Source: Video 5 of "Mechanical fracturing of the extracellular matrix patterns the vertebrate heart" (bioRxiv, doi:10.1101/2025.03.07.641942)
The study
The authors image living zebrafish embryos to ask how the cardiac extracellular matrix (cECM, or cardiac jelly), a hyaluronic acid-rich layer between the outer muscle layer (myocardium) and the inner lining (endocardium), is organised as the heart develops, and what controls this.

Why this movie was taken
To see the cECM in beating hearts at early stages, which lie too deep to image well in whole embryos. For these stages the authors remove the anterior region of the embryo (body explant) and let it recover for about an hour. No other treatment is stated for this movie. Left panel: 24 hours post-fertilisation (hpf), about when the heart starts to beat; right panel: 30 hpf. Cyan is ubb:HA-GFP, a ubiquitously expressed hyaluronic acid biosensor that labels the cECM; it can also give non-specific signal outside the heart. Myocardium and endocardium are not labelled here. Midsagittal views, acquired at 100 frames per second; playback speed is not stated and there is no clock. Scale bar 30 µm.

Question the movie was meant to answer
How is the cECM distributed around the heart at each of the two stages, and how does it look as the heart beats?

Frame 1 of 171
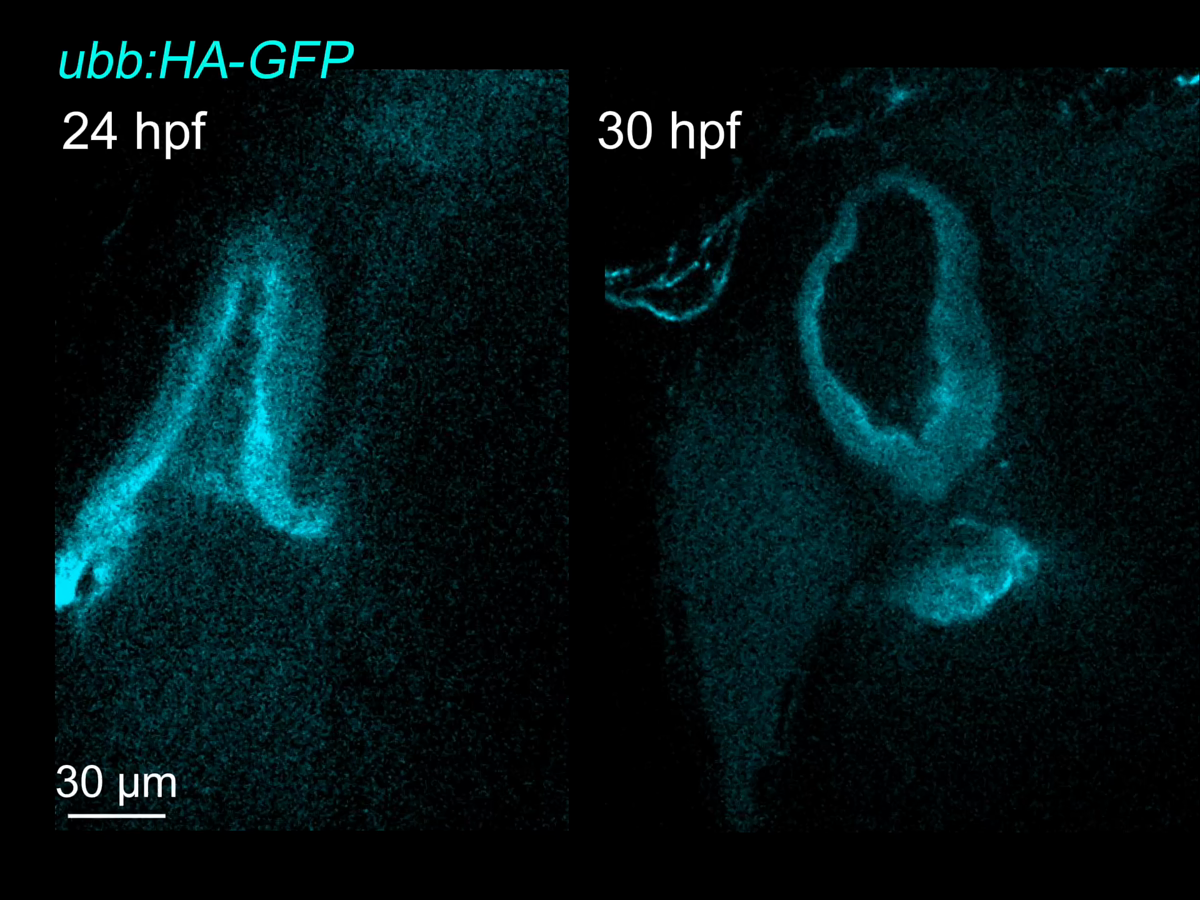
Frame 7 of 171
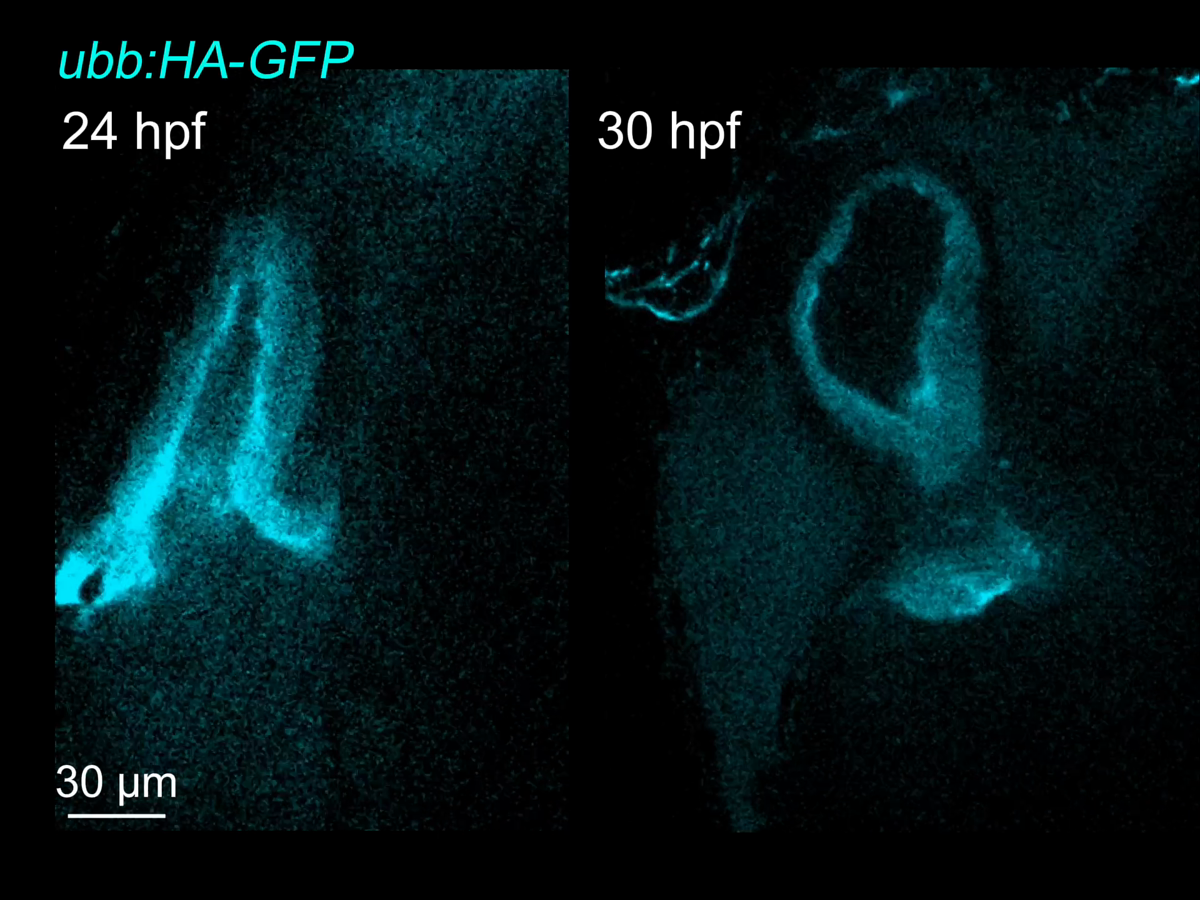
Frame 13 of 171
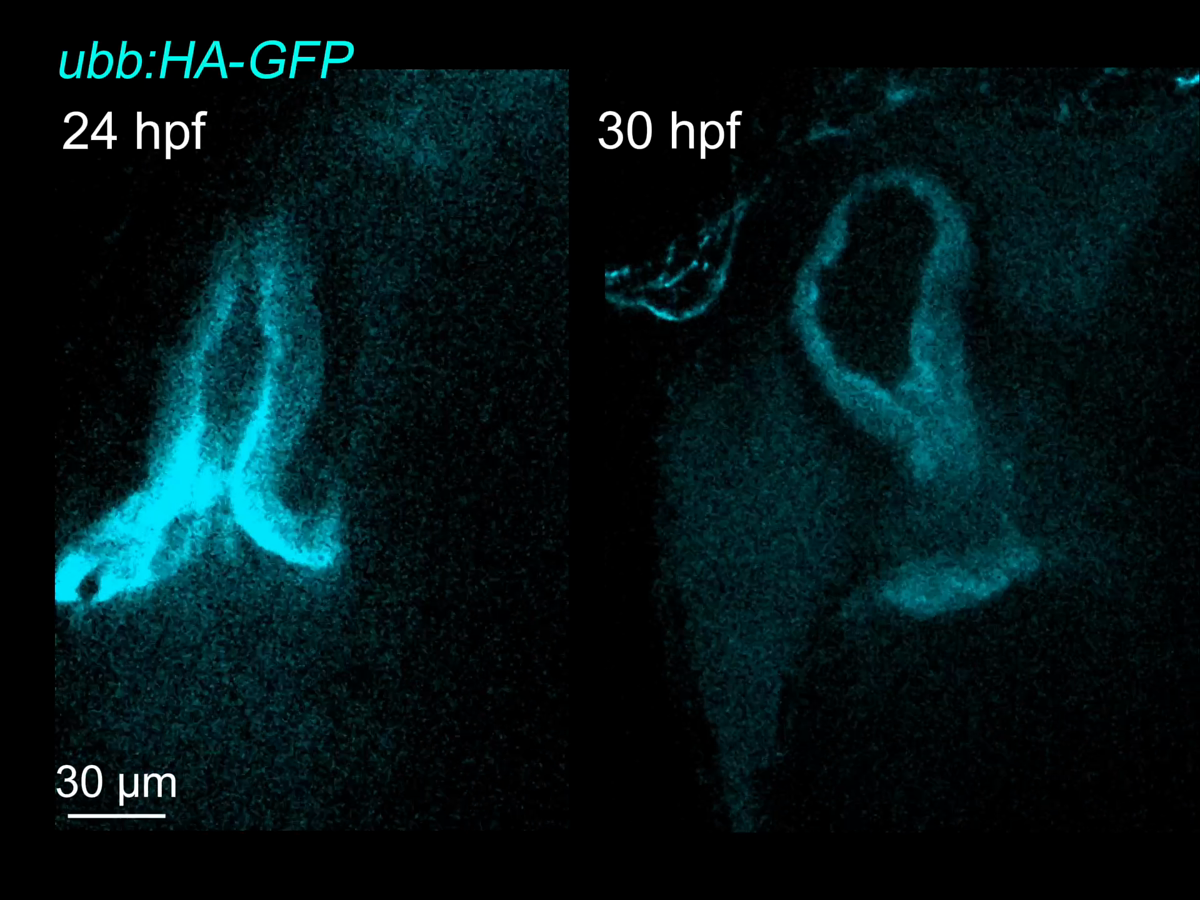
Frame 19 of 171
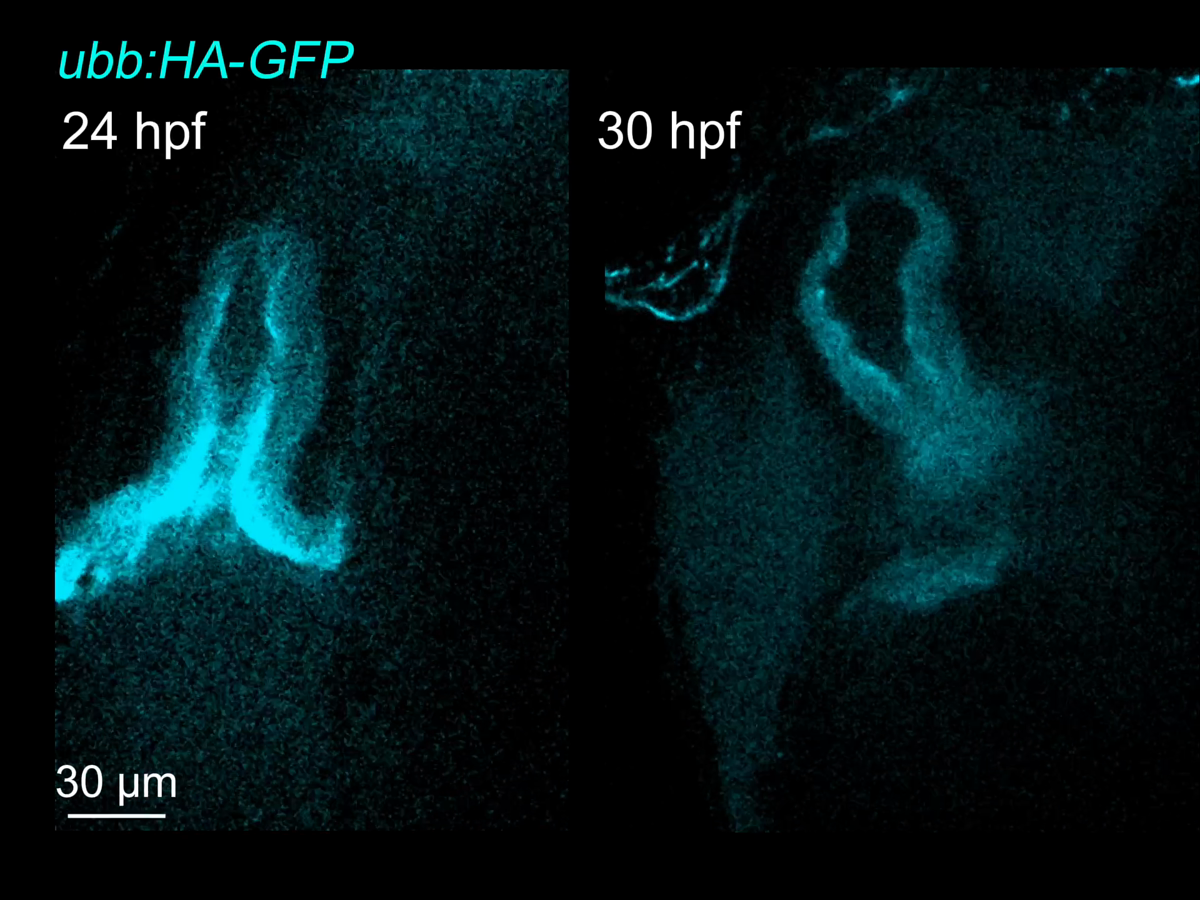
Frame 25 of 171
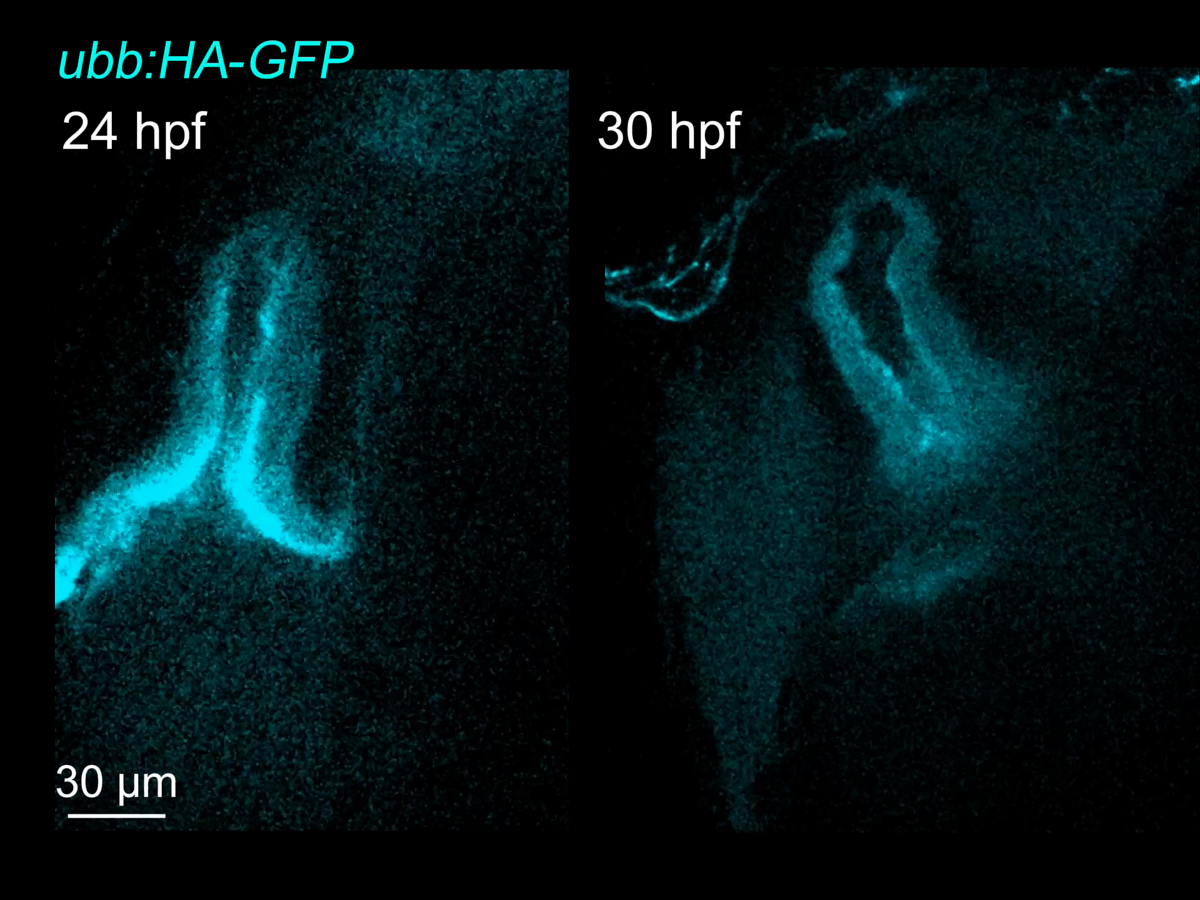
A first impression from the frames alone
Abrupt step or notch in jelly thickness near the far end. Seen: a pad of about 10 µm ends sharply beside a stretch of only a few µm, giving a stepped inner border. The step moves with the wall and returns after relaxation (about 49-57). Inference: a sharp edge resembles a local break, a detachment or a boundary between matrix domains more than a gradient. It could be an early site of matrix loss under cyclic strain, or the border with the outflow region. A fold or an oblique cut remains possible.

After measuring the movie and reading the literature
Notch in heart jelly is mostly a bend
In one 30-hour zebrafish heart the inner edge of the jelly layer steps by about 3 micrometres near the far end, but the outer edge shifts nearly as much, so the jelly there thins only from about 7 to 6 micrometres.

The test that would decide this, muscle and lining labelled in adjacent planes over several beats, cannot be run on this movie. What follows concerns one heart, one plane and one displayed cycle.

At 30 hpf the cardiac jelly rings a beating chamber, probably the ventricle by comparison with Fig. 3B. The first reader saw a pad of about 10 µm end abruptly beside jelly of a few µm, and suggested a local break, a detachment or a domain border.

The stepped inner border is real: it is present in 9 of 9 measured phases, with an inner step of 3.18 ± 0.43 µm. It is not a thickness step of the size described. In all nine the outer edge of the signal shifts the same way, by 2.48 ± 0.31 µm; a straight local chord gives 2.1-3.0 µm. Mean jelly thickness is 6.95 µm in the pad and 6.17 µm beyond it. A synthetic 10-to-4 µm step was recovered with no outer step, so the method would have seen what the reader described.

Some results count against a pure bend. The jelly is thinner past the step in 8 of 9 phases, and its thinnest point there is 4.4-6.7 µm by phase, or 3.3 µm at the strictest edge threshold. In the 24 hpf panel inner steps are smaller, 1.4-2.1 µm, but thickness there could not be compared. On the other hand, larger thickness changes lie elsewhere on the same 30 hpf wall in 9 of 9 phases, and an equal or larger inner step in 5 of 9, so the site is not special.

The apparent repeats are copies: each image is held for three frames and 19 images are looped three times.

The best explanation, about 65% likely, is a bend of the jelly layer with mild thinning beside it. By eye the notch tightens into a crease during contraction, as a hinge would; the cause is untested. The reader's own refuter, a fold over even jelly, is largely but not fully met.

A shallow early fracture is the main rival, about 25%. The authors use this movie to say fractures start at 30 hpf, and Fig. 3B falls from about 10 µm to about 0. This notch never falls below 2 µm, their fracture limit at 48 hpf. Matrix loss under cyclic strain is thus the paper's own idea, and this notch is weak evidence for it.

The nearest known work is the source preprint; two other opened papers describe regional thickness and chick endocardial folds. All that is left is a caution: an inner-edge notch in this reporter need not be a fracture.

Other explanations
(1) Early, shallow cECM fracture as the authors describe. About 25%. FOR: thinning in 8 of 9 phases, local minima down to 3.3 µm at the strictest threshold, smaller inner steps in the 24 hpf panel, and a sharp gap near the outflow end in their Fig. 3B. AGAINST: never below 2 µm, the paper's fracture limit (given for 48 hpf), while Fig. 3B falls to about 0; the outer edge moves too; larger thickness changes lie elsewhere on the wall in 9 of 9 phases. (2) Oblique cut or motion through the plane. About 7%; may contribute. FOR: single plane. AGAINST: present in 9 of 9 measured phases. (3) Border with the outflow region or a matrix domain. About 3%. FOR: thinner, dimmer jelly beyond the far side of the pad. AGAINST: that is the opposite side of the pad from the notch; no marker. (4) Detachment. Under 1%: no dark gap seen in the jelly at this site. Noise is excluded by recurrence in nine distinct phases.

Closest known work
Nearest: source preprint 10.1101/2025.03.07.641942 (opened). Same reporter, stage, movie and proposed cause (cyclic strain); differs in that its plotted fracture is a real loss of thickness, while this notch is mostly a bend. What is left as new is only that caution about one notch. PMC8752364 (opened): regional jelly thickness at 26 hpf, thicker on the left and in the atrium; broad differences, no local step in the passages read. PMC6463132 (opened): endocardial folds along the chick ventricular outer curvature; same idea of folding over jelly, but later looping stage and linked to trabeculae. PMC8916774 (not opened, abstract only): endocardial protrusions in zebrafish trabeculation.

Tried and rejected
Otsu lumen segmentation failed at most phases; replaced by a seeded fill. Contraction phases were not measured because the lumen closes near the pad. Independent repetition rejected: later passages are copies. Guide-line artefact: a wide chord was noisy at its ends, so a local chord was run at all nine phases. The 24 hpf thickness control failed because the outer edge is too noisy (apparent thickness jumps of 1.7-5.1 µm). Integrated intensity gave no clean drop at the step alone. My first draft said the jelly never fell below about 5.6 µm; that was a mean, and is corrected to 4.4-6.7 µm by phase, 3.3 µm at the strictest threshold.

